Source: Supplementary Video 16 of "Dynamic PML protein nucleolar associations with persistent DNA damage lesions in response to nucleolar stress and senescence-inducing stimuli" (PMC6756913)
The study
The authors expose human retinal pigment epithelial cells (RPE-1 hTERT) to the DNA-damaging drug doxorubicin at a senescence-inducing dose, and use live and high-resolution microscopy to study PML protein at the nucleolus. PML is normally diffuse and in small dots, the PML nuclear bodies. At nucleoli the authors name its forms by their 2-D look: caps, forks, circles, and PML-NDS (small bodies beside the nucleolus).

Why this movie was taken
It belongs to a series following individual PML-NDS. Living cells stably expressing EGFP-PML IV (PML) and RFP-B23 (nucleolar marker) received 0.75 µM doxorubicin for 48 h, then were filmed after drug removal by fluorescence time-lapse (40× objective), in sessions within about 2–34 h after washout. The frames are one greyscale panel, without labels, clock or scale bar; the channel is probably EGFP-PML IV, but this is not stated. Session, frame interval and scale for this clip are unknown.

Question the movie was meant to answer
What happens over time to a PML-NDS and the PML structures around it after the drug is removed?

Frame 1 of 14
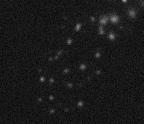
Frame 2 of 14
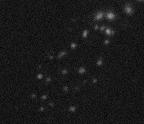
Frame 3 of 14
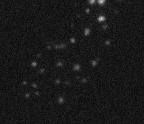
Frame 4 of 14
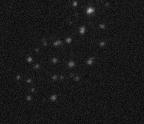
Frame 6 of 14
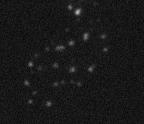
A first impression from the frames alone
A PML shell appears to assemble in two stages: first a beaded line, then a lateral filling-in to a dome with a sharp convex side. Seen: PML is a thin beaded row in frames 1-6, a band by frame 8, an arc with a dim patch on one side in frames 9-12, and a smooth dome in frame 14. Its convex edge is strongest and signal fades toward the nuclear interior. It gains signal while compact bodies do not. Known from other work: diffuse PML can coat nucleolar caps as a bowl. Unexplained here: why growth starts as separate beads on a line, widens mainly to one side, occurs after drug removal, and is obvious at only one site in this nucleus. Inference: several small seeds, perhaps on an exposed rDNA or cap edge, may nucleate a coat that then spreads over a surface.

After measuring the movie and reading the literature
New PML cap forming; already shown by authors
In one nucleus, a few faint dots of PML protein become a bar and then a dome over about an hour; this is one of four new nucleolar caps the authors already published, filmed about 43 hours after the drug was added rather than after it was washed out.

Three tests the seeding idea needs cannot be run here: a nucleolar or rDNA marker, a z-stack, and repetition in more caps. The repetition available is weak: a line of three faint dots starts 1 of 3 cap-genesis movies.

In that one nucleus the growth is real. Integrated signal rises 2.7-fold, and 2.5- to 2.8-fold with other apertures or local background, while three nearby bodies stay level or fade and body width is constant. Against this, fewer compact bodies were counted in frames 1, 2 and 14, so part of the early jump could be sampling or focus. From frame 3 the signal still doubles. A shell turning face-on should not do that, though it cannot be excluded.

The first reader's two stages partly hold. Width is flat to frame 4, then increases; a hinge fits better than a line, which corrects my first draft. The beaded stage is short: three peaks in frame 1, two in frames 2-3, a bar afterwards. No random window in frame 1 imitates the row, but a few do in frames 2 and 3.

The clip's stated background is wrong. Landmarks in Figure 4A, Cap#3, fit movie frame 2, and those of the last panel fit frame 12. It was filmed about 43 h after doxorubicin was added, at 5-min intervals. The fork-fusion event cited as Video 16 lies in another file. So "after drug removal" does not apply, and Supplementary Figure 7C shows caps can arise then anyway. "Only one site" is also ordinary: nucleoli with and without PML coexist in one nucleus.

The authors already describe this: diffuse PML gathers on a nucleolar pole to form a cap, a bowl in 3-D, near segregated polymerase I. One-sided filling is the usual look; Cap#1 and Cap#4 show it, and their signal rises too, in windows that can include neighbours.

What remains is the dotted start. Cap#1 and Cap#4 begin as patches beside compact bodies, with one or two faint peaks, not a line. Fixed-cell images show mature PML coats are themselves punctate, so an uneven thin coat is at least as good an explanation as seeds. The eLife paper's single coats bridging several nucleolar caps would also fit, by inference.

Verdict: genuine growth of one cap, already published as a cap birth; the bead-first detail is visible in their figure, undiscussed in the passages read, and untested as to cause.

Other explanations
Shell already present: (1) turning face-on. Against: signal at least doubles, bodies level. For: no z-stack; the cell moves. 0.06. (2) Focus. Against: constant widths; for: fewer bodies in frames 1, 2, 14. 0.04. Nature of the dots, not separable here: (a) uneven thin coat seen edge-on. For: mature PNAs are punctate along their rim in confocal and STED, endogenous PML (Fig 6A-C, Supp Fig 8), though on a finer scale and in fixed cells; peaks only 33-44 above background at SD 4.4. 0.4. (b) nearby small PML bodies merged or overgrown. For: many dots; Cap#1 and Cap#4 start beside bodies. Against: 0 of 841 collinear random windows in frame 1. 0.3. (c) several nucleolar caps joined by one coat. For: PMC11466457 reports single PNAs bridging several caps. Against: no marker here; 1 of 3 movies. 0.3.

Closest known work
PMC6756913 (opened, source): nearest; same event, same cell. What is left: the dotted start and the change of pace, visible in Fig 4A but not discussed in the passages read. PMC11466457 (eLife 2024, opened): diffuse PML accumulates around the nucleolar cap to form a bowl, and single funnel- or bowl-type PNAs appear to bridge several caps. Same drug and structure; that passage does not follow one coat growing from dots. Five searches gave no paper on stepwise seeding; other hits were not opened.

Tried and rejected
Rejected: global brightening, saturation (site peak is at most 67 above background), spliced frames other than the copy at 13, "after drug removal". My first-draft statement that widening has no break is withdrawn. Not fully rejected: rotation and focus (no z-stack). Could not be run: B23/UBF/PAF49 co-location, 3-D total PML. Cap#2 as a movie not tested: opens used up.

